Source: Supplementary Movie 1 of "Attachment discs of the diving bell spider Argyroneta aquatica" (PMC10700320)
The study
The authors film living water spiders, which spend their whole life cycle underwater, while they spin attachment discs (the silk anchors that fix the dragline to a surface). They also examine the discs by microscopy and measure the strength of discs and dragline. The species is already known to carry air on water-repellent body hairs.

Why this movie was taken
It is part of the basic description of disc spinning underwater. It is a greyscale high-speed recording, with no stain or label, of the opisthosoma (abdomen) and spinnerets of one spider, seen through the transparent substrate on which it spins. Underwater spinning was filmed from above with the spider upside-down; whether this animal was free or fixed to a holder, and whether the substrate is polystyrene or glass, is not stated for this movie. Single panel, shown at 33x slow motion; many file frames are repeats. The exact recording speed is not given (500, 1,000 or 2,000 frames per second were used in the study). No clock or scale bar.

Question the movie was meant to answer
How do the spinnerets and opisthosoma move while a disc is spun underwater, and how does the air around the spinnerets behave meanwhile?

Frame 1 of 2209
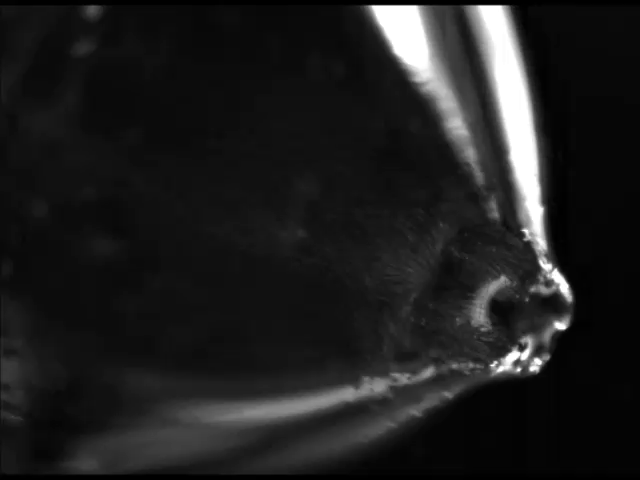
The opisthosoma of a living water spider tapers to its spinnerets, the movable appendages that will fix its dragline to the transparent substrate. In spiders generally, the anterior lateral spinnerets carry both the major ampullate spigots, which supply the dragline, and the piriform spigots, which lay sticky, glue-coated fibres over it. Rapid spinneret strokes, combined with movements of the whole abdomen, spread these fibres into a disc. Underwater, that glue must reach and bond to a wetted surface. *Argyroneta*'s water-repellent hairs hold an air layer over the abdomen, so the recording asks whether air also envelops the spinnerets, and whether it stays with them or is displaced as they work.

At this moment the spinnerets appear gathered into a compact group at the abdominal tip, with no disc or thread discernible. The abdomen carries air: smooth, strongly reflecting bands along both flanks are probably the air–water interface, and they converge on the spinnerets, where the reflections break into small bright patches. Fine hairs fringe the spinneret region. The pale crescent beside a dark recess could be a curved air surface or the reflective edge of a spinneret; one still cannot decide. Nor can it show whether the spinnerets already touch the substrate, so this is best read as a state before visible spinning.

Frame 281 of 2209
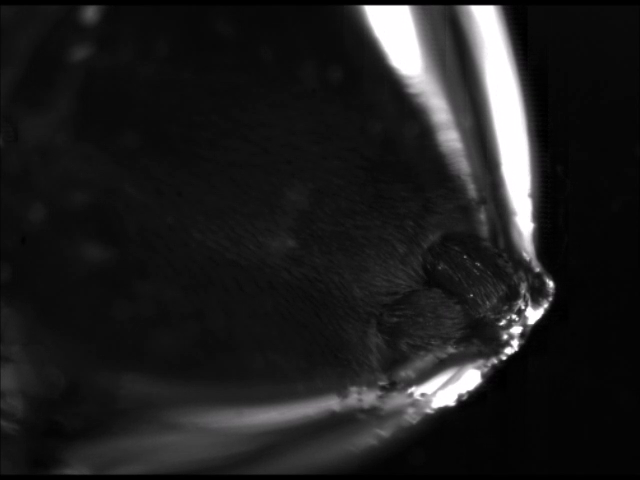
The spider holds its spinnerets still for most of this interval, then rearranges them quickly. Two stout, hair-covered spinnerets, which had converged on the pale crescent, swing toward one flank and end side by side, angled differently, with the area behind their ends uncovered. They are probably the anterior lateral pair, which carries the piriform spigots, moving into a working posture, perhaps by muscles at their bases together with haemolymph pressure. The whole abdomen also slides a little headward and toward the same flank, so part of the change comes from the opisthosoma.

The air boundary changes shape with them. The pale crescent shrinks to a trace at one spinneret's end and then disappears, while a broad, strong reflection appears on the flank beside that spinneret. The outer reflecting contour still wraps the tip and no bubble detaches, which suggests the spinnerets move within a deformable air envelope. A changed reflection angle could explain some of the brightening. No silk or disc is discernible, so this may be preparation or an early stroke.

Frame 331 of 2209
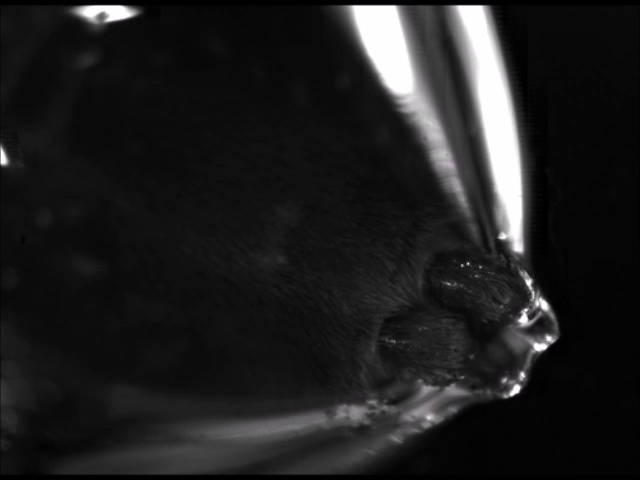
The spider now swings its two large spinnerets into closer alignment, in one fairly steady movement. The spinneret that had pointed obliquely across the tip turns until it lies nearly parallel to its partner, and both point toward the rear. The spinneret bases and the flank outline shift slightly together, so a small swing of the whole opisthosoma probably adds to the spinnerets' own movement.

The air surface follows this motion. The pointed contour at the tip first draws out, then becomes blunter and broader, and a smooth, translucent area opens between the spinneret ends and the outer edge. This looks like a meniscus stretched over the moving appendages, probably held by surface tension and by water-repellent hairs. The strong flank reflection fades to faint streaks with no bubble released, so the air surface more likely tilted or was reshaped than lost its air. The smaller spinnerets may sit within the translucent area, but they cannot be resolved. No thread or disc is discernible, so silk release remains unproven.

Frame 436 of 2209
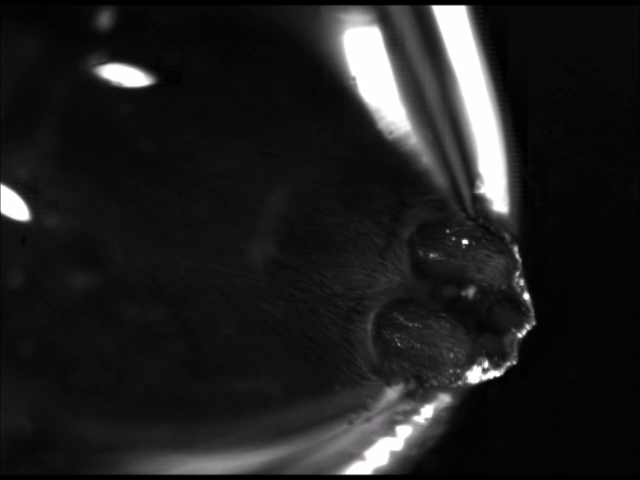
The spider opens and closes its large spinnerets like a pair of jaws. From near-parallel, they swing apart progressively, with their free ends diverging, stay spread briefly, then snap back side by side much faster than they opened. This fits the paired strokes by which other spiders spread piriform fibres sideways over the dragline, though no silk is discernible here, so it could equally be a preparatory stroke. The flank and abdominal reflections shift as the spinnerets close, so the opisthosoma moves with them.

The air surface follows the cycle. As the spinnerets part, it spans the widening gap and is drawn to a sharp peak at the rear, perhaps over the smaller spinnerets or anal tubercle; as they close, it shortens to a blunt, rough-edged contour. This rapid return without a visible bubble supports an air layer that stretches and recoils with the spinnerets. The jagged flank reflection appearing at closure may be ripples in that surface.

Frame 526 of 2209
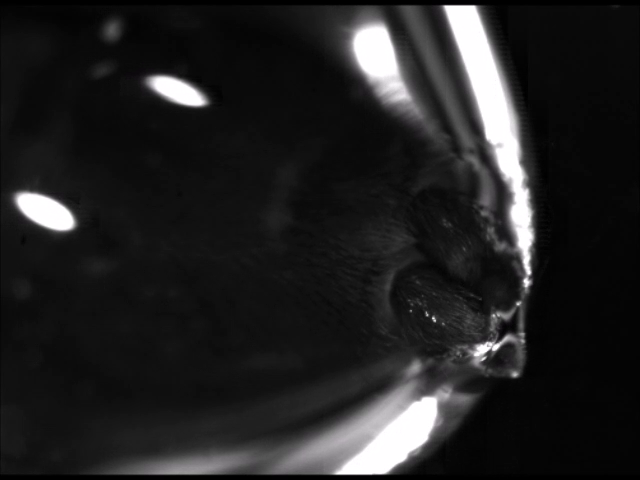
The spider now sweeps both large spinnerets toward the same flank instead of opening and closing them. The spinneret on the opposite side turns first, swinging obliquely across the tip until its end nears its partner and the gap between them narrows. The partner then tilts the same way. The opisthosoma joins later: its surface reflections stay almost still during the first turn, then drift steadily rearward while the spinneret bases shift toward the opposite flank. The spinnerets therefore start the stroke on their own, and abdominal movement adds to it. In other spiders, such combined sweeps lay piriform fibres to one side of the dragline.

The air envelope extends and deforms without shedding a visible bubble. The reflecting flank surface spreads along the tip, while the blunt rear contour is drawn into a straight edge with a sharp corner, enclosing a small bright-rimmed compartment. This is probably an air film stretched over a smaller spinneret; the thin rim could also be silk, but no thread can be followed to an anchor.

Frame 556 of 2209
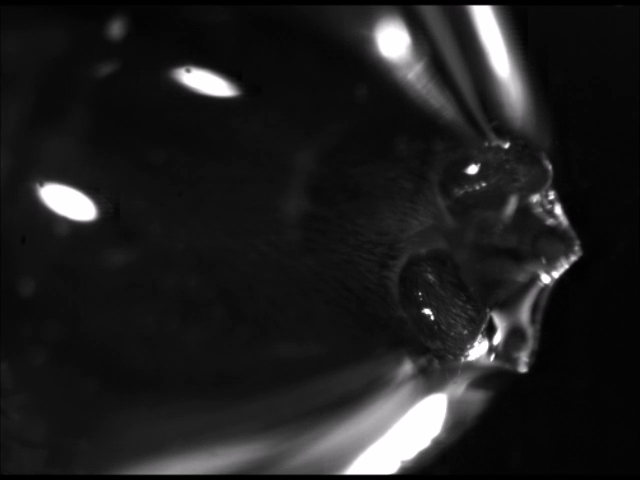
The spider reopens its spinnerets, but mainly by moving one of them. After a brief pause, the spinneret that had crossed toward its partner swings back outward to its own flank until its end points rearward. The partner stays oblique and turns only a little steeper, so this looks like the return half of the one-sided sweep and shows that each spinneret can be driven separately. Reflections on the opisthosoma drift rearward during the swing, so the abdomen probably tilts or shifts with it.

The air envelope is reshaped again: the flank reflection retreats from the tip as the spinneret pushes outward, and the contour is drawn into a beaded peak over a dark rounded body, perhaps a smaller spinneret. Beside the partner, the small compartment stretches into concave, bright-edged arms, as expected of a meniscus pulled between hairy supports. No bubble escapes. As the outward swing begins, a short, straight line flashes beside the granular end of the moving spinneret; it could be a taut thread, but it is too brief to follow to an anchor. The short bright bar in the opened gap could be a reflection, a smaller appendage or silk.

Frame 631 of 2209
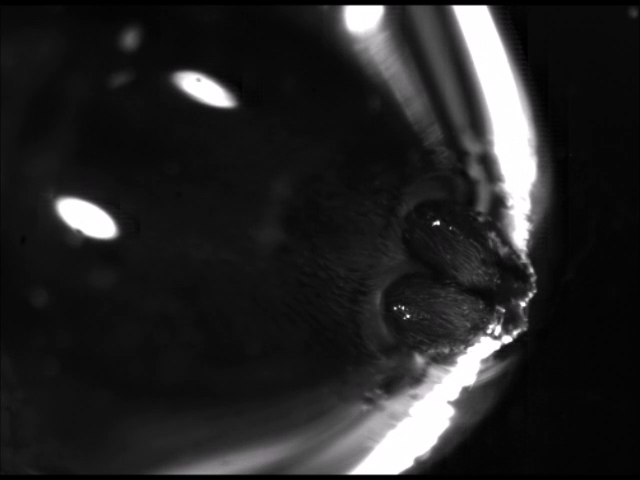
The spider completes another opening-closing cycle. It first holds the spinnerets widely apart, then brings them together in sequence: the recently opened spinneret leads, swinging inward, and its partner follows, turning from oblique to rearward-pointing. They finish side by side with their ends converging. The opisthosoma reverses too: its surface reflections drift rearward during the spread, then back forward as closure accelerates. The spinneret bases and tip also draw forward, so abdominal retraction or tilt probably adds to the spinnerets' own adduction.

The air envelope recoils as its supports come together. The pointed rear contour shortens into a rough, blunt edge, the stretched compartment collapses, and strong reflections extend along both flanks to the tip. With no bubble visibly released, this again fits a retained air surface being reshaped, although tilt contributes to the brightness. The small bar in the gap shifts with the leading spinneret before being lost from view, making a substrate-anchored thread less likely; piriform silk release remains unproven.

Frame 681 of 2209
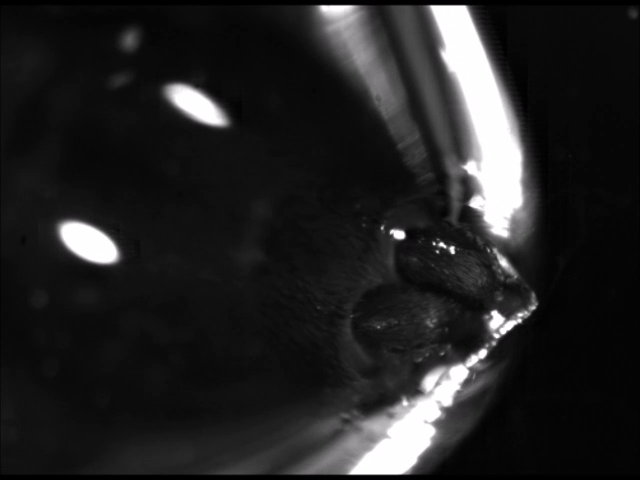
The spider holds its large spinnerets nearly side by side at first, then draws the abdominal tip forward and toward one flank. The opisthosoma leads with a small, gentle drift of its surface reflections. Late in the interval these reverse forward while the spinneret bases move faster. The spinneret on the side toward which the tip moves is withdrawn further than its partner, so their ends become staggered and a gap opens between them. Unequal retraction or tilt of the two spinnerets, added to abdominal movement, probably produces this. It resembles the start of another asymmetric stroke.

The air envelope is again pulled from a blunt edge into a sharp peak. This time the peak stays about as far rearward as before while the bases withdraw, so something inside probably props it up, perhaps the smaller spinnerets or anal tubercle. On the opposite flank the reflection breaks into a jagged edge and pulls back from the tip, consistent with local buckling or tilting of the air surface. No bubble detaches, and no anchored silk is discernible.

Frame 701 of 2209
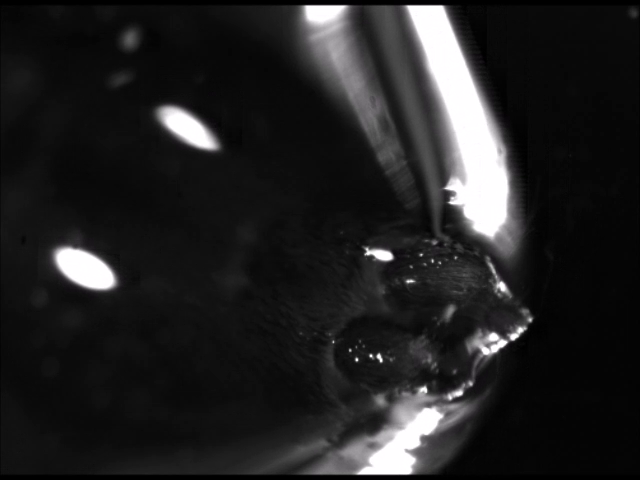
The spider carries the asymmetric stroke into a spreading of its large spinnerets while swinging the opisthosoma further toward the same flank. The abdominal reflections and both spinneret bases travel that way together, steadily, so the whole abdomen probably shifts or tilts. The spinnerets add their own motion, which is clearest late in the interval: the one on the trailing side turns from oblique to nearly rearward-pointing, and the gap to its withdrawn partner widens. The partner's pale, granular end comes into view and could be its spigot-bearing face. A short bright bar again shows in the gap; its return on reopening favours a smaller appendage or a reflection over an anchored thread.

The air envelope's peak shifts less than the bases, which still suggests internal support. Beside the withdrawn spinneret, its straight, beaded edge breaks into concave arcs between corners, as expected of a meniscus pinned on separating supports. No bubble detaches, and silk deposition remains undemonstrated.

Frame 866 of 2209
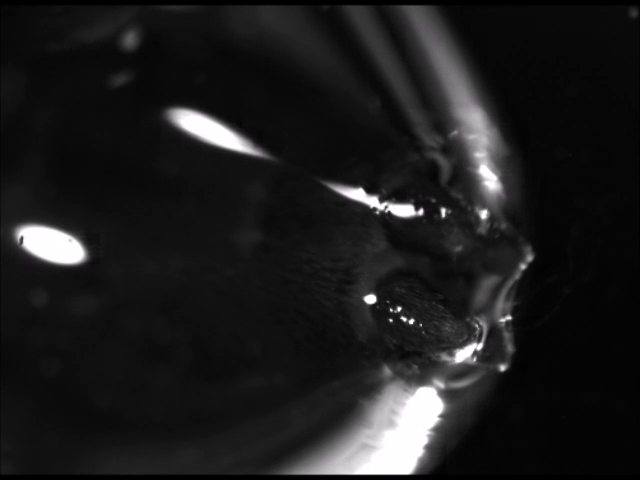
The spider completes its spread, holds it, closes, then sweeps both large spinnerets to the opposite side while the opisthosoma reverses direction. The withdrawn spinneret first swings outward to its own flank; after a near-static hold, the pair returns side by side. The other spinneret then tilts inward, its partner follows obliquely, and the whole tip swings toward the opposite flank, fastest late on, as the gap reopens. Spinneret strokes and abdominal swings are therefore superimposed, which in other spiders spreads piriform fibres across the disc's width.

On the flank the tip swings toward, the dark groove kinks and the strong reflection frays, then fades, probably because bending compresses and tilts the air-covered surface. During the spread, a concave meniscus spans from peak to spinneret; it shortens on closure and re-forms on reopening, with no bubble visibly lost. Pale lobes exposed in the gap during the hold favour smaller spinnerets as its internal support. Faint curved lines beyond the tip could be silk or hairs; no anchored thread is resolved.

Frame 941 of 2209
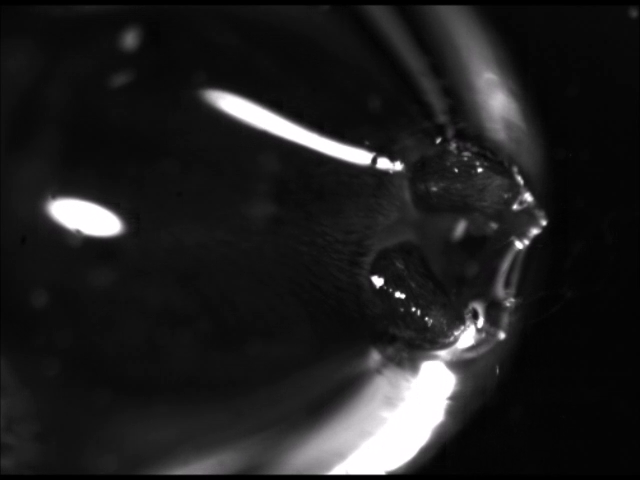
The spider reopens its large spinnerets, holds them wide, then starts to close them. The spinneret on the flank the tip swung toward does most of the work, turning outward quickly until its end faces that flank, while its partner becomes steeper. After a brief near-still hold, the first spinneret swings back to point rearward. The opisthosoma runs on its own timing: its reflections drift rearward through the spread and much of the hold, then shift toward that flank as closure begins and the tip draws forward. Abdominal swing would thus carry successive spinneret strokes to different places.

The abdominal air surface smooths as it reopens: the kinked groove straightens and a broken reflection joins into one stripe, supporting reversible bending rather than air loss. The meniscus between peak and partner lengthens, then shortens, with no bubble released. A rounded lobe reaching into the peak at full spread strengthens the case for smaller spinnerets propping it up. Faint lines beyond the tip persist, but no anchored silk is resolved.

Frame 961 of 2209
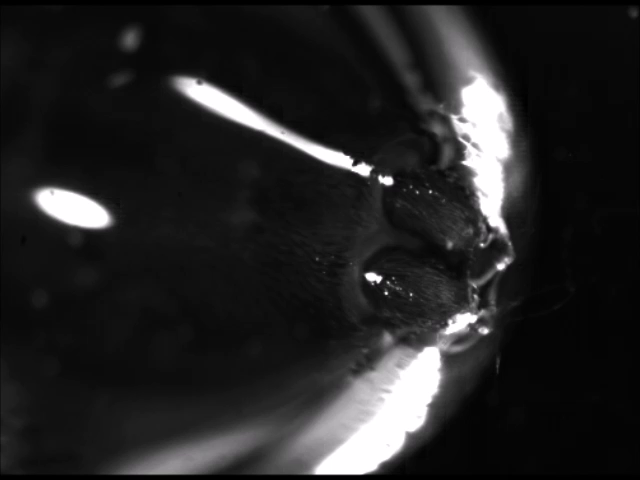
The spider finishes the closing stroke, bringing its large spinnerets together while the opisthosoma draws forward. Both contribute: the steep partner swings back to point nearly rearward, and the other tilts inward from its rearward position, narrowing the gap from both sides. Most of the closing happens early, then slows, although the tip keeps drawing forward a little. This fits adduction added to abdominal retraction or tilt. The short bar in the gap stays nearly in place as the inward-tilting spinneret comes to overlap it, favouring a small structure seated between the spinnerets or a reflection.

The air envelope buckles again as it shortens: the peak blunts, the concave meniscus folds into a smaller compartment, and a jagged reflection spreads along the flank beside the inward-tilting spinneret, where the groove kinks. No bubble detaches. A faint loop now curves beyond the tip, and a short line beside it stays put as the tip withdraws; either could be silk, but no continuous anchored thread is resolved.

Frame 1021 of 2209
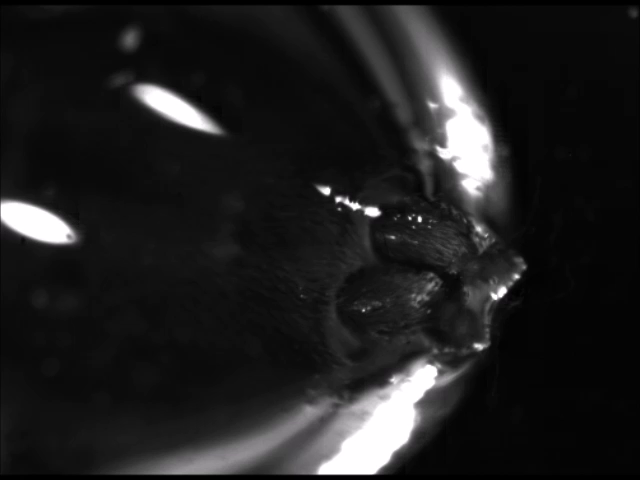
The spider exposes the tissue behind its large spinnerets, then reverses the abdominal swing. At first the pair barely moves while pale, granular lobes fill the space behind it, probably smaller spinnerets coming forward or into view. Late in the interval the bases draw quickly forward and back toward the opposite flank. The inward-tilted spinneret straightens as its partner tilts inward; both turn the same way, so abdominal rotation could contribute as well as an asymmetric stroke. The opisthosoma's reflections drift forward well before the bases speed up, so the abdomen probably starts the reversal.

The bright-rimmed compartment closes early, and the air boundary now runs tightly over the lobes, with a concave edge between two corners. The film probably settled onto its supports, although local wetting cannot be excluded. The joined abdominal stripe splits again as the kinked groove straightens, so local curvature is changing. No bubble escapes. The faint loop dims but keeps its place while the abdomen shifts beside it, so it is better explained by a thread lying on the substrate than by body hair.

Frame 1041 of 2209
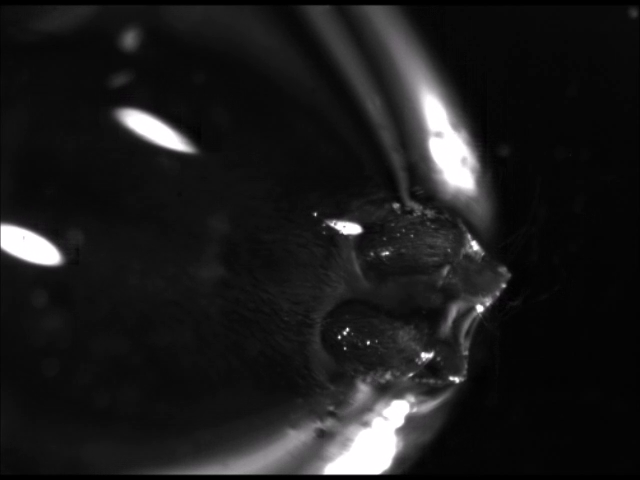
The spider converts the reversed abdominal swing into another spread of its large spinnerets. The partner that had just tilted inward does most of the work: it first draws forward with the tip, then swings out toward the flank the opisthosoma is moving to, slowing as it nears full spread. The other spinneret straightens to point rearward, and a wide gap opens between their previously touching sides. Because the two now diverge, abdominal rotation alone cannot explain the movement; abduction at the spinneret bases must contribute. Abdominal reflections drift steadily the same way, so the stroke is again carried sideways by the whole abdomen.

The air boundary lengthens between its two rear corners as they move apart, and pale curved folds appear behind the gap, either film stretched between supports or the surfaces of smaller spinnerets. The broken reflection beside the straightening spinneret's base gathers into one smooth patch, again fitting elastic-like recovery of a buckled air surface without visible bubble loss. Fine lines fan out beyond the peak; hairs or silk remain possible, with no anchor resolved.

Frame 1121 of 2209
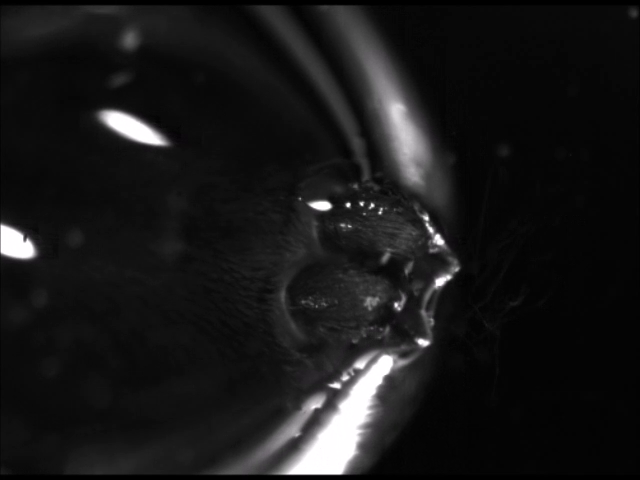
The spider finishes the spread on both sides, holds it, then closes both large spinnerets quickly. Both ends swing outward, one turning steeply toward its flank and its partner angling the opposite way, so this is true abduction rather than one-sided tilting. After a near-still hold, both swing inward to point rearward with only a narrow gap between them. During the spread the opisthosoma slides back sideways by about a third of a spinneret width without moving rearward; its reflections do drift rearward, so they probably report tilt. As the spinnerets close, the abdomen moves steadily headward by about two-thirds of a spinneret width. Here, adduction is therefore coupled to abdominal withdrawal.

While open, the gap reveals pale lobes, probably smaller spinnerets, and the meniscus stretches as a smooth double-edged band between its two rear corners. Closure breaks it into beaded facets, then shortens it, while the flank reflection frays; no bubble is lost.

A tangle of fine lines behind the tip is now clearer. It stays in place as the tip withdraws, and during the hold one dark strand crosses in front of the bright air film without moving with it. Both fit silk lying on the substrate between animal and camera, although its connection to the spigots is unresolved.

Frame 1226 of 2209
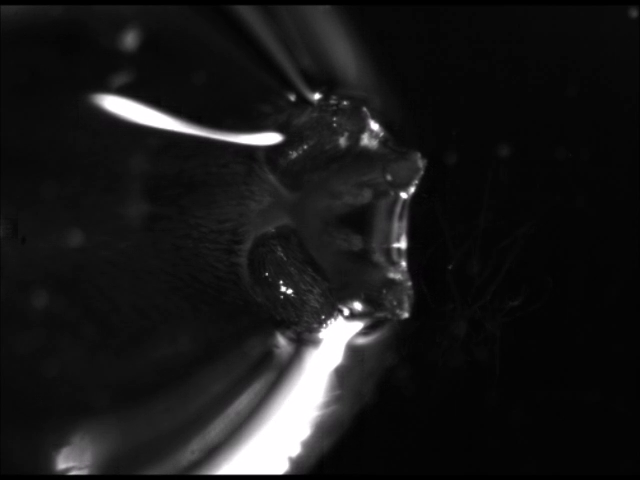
The spider combines another wide spread with a fast sideways swing of the opisthosoma, after keeping its large spinnerets closed for about half the interval. While they stay together, their bases draw slightly forward but the rear lobes hardly move, exposing more of those lobes. Both large spinnerets then swing steeply to their own flanks, quickly at first and slowing near full spread. As this starts, the whole abdomen swings toward one flank by more than half a spinneret width, then stops, while it keeps drawing slowly headward. Abdominal withdrawal is therefore not tied to closure, as I suggested last time.

The two rear corners also separate to roughly twice the distance they had while the large pair was closed, each over a rounded lobe, probably the posterior spinnerets moving apart too. Two smaller pale lobes deeper in the gap may be the median pair. The meniscus stretches between the corners as a smooth double-edged band and no bubble detaches; joined reflections suggest a smoother air surface beside one base.

The fan of fine lines stays fixed as the tip retreats from it, and more strands can be followed. That strengthens the case for silk already on the substrate, though no link to a spigot shows.

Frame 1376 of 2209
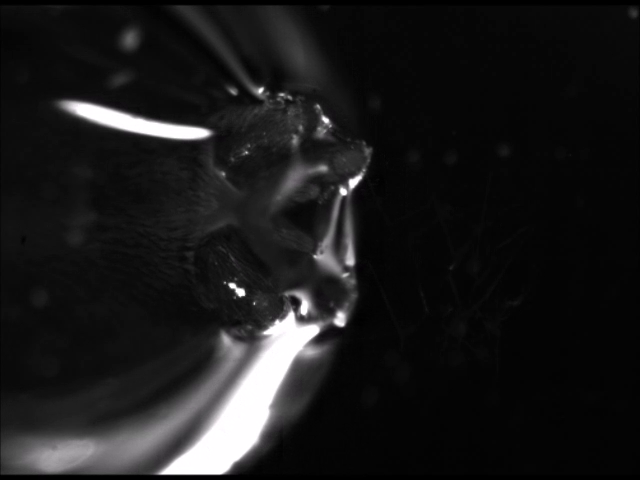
The spider closes and reopens its large spinnerets while its abdominal tip keeps withdrawing. After a brief hold at full spread, both swing inward to point rearward as their bases draw forward; they then turn outward again, with the tip pausing only near closure. The rear corners stay far apart throughout. The lobes beneath them, probably the posterior spinnerets, can therefore stay spread while the larger pair works, so the two pairs are not locked together.

The air film follows both pairs. A bright crescent joins one large spinneret to its rear lobe, collapses at closure, and re-forms as a bright-rimmed pocket on opening. Between the corners, the band splits into a fork whose inner point meets a pale lobe, perhaps a median spinneret pinning the film. No bubble detaches.

The tangle again stays fixed, and long straight lines now lie in ground the tip has just vacated. They did not show against the abdomen when it covered this ground earlier, although specks fixed on the substrate did, so the spider probably laid them during this bout. On each side a line turns back sharply near where a large spinneret had reversed at its last spreads and closures. Emergence from a spigot is still not resolved.

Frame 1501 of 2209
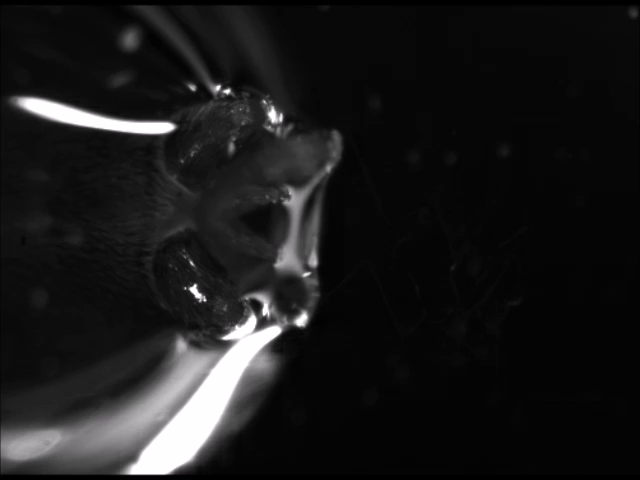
The spider runs another full cycle. Both large spinnerets swing inward to nearly parallel while the abdominal tip withdraws quickly; withdrawal then mostly pauses as they reopen, resuming slowly at full spread. Over repeated cycles, this stepwise retreat sets successive strokes down on fresh ground. During reopening, one posterior spinneret shows as a long pale process while the opposite rear corner hardly moves, so even the two posterior spinnerets may act separately.

The gap now frames two pale lobes with granular ends, strengthening their identity as the median pair. The film changes from a narrow fork into a broad, concave sheet touching both tips, as a meniscus pinned on them would. At closure it tightens into a bright ring around the other posterior spinneret, then relaxes with no visible bubble loss.

In the vacated ground, two long lines meet at a sharp inner corner, which lies within half a spinneret width of where one large spinneret's end had rested during an earlier closure. That is what one fibre laid by an outward-and-inward stroke would leave, and fits better than chance crossing; one arm runs on toward the withdrawing tip, without a resolved spigot connection.

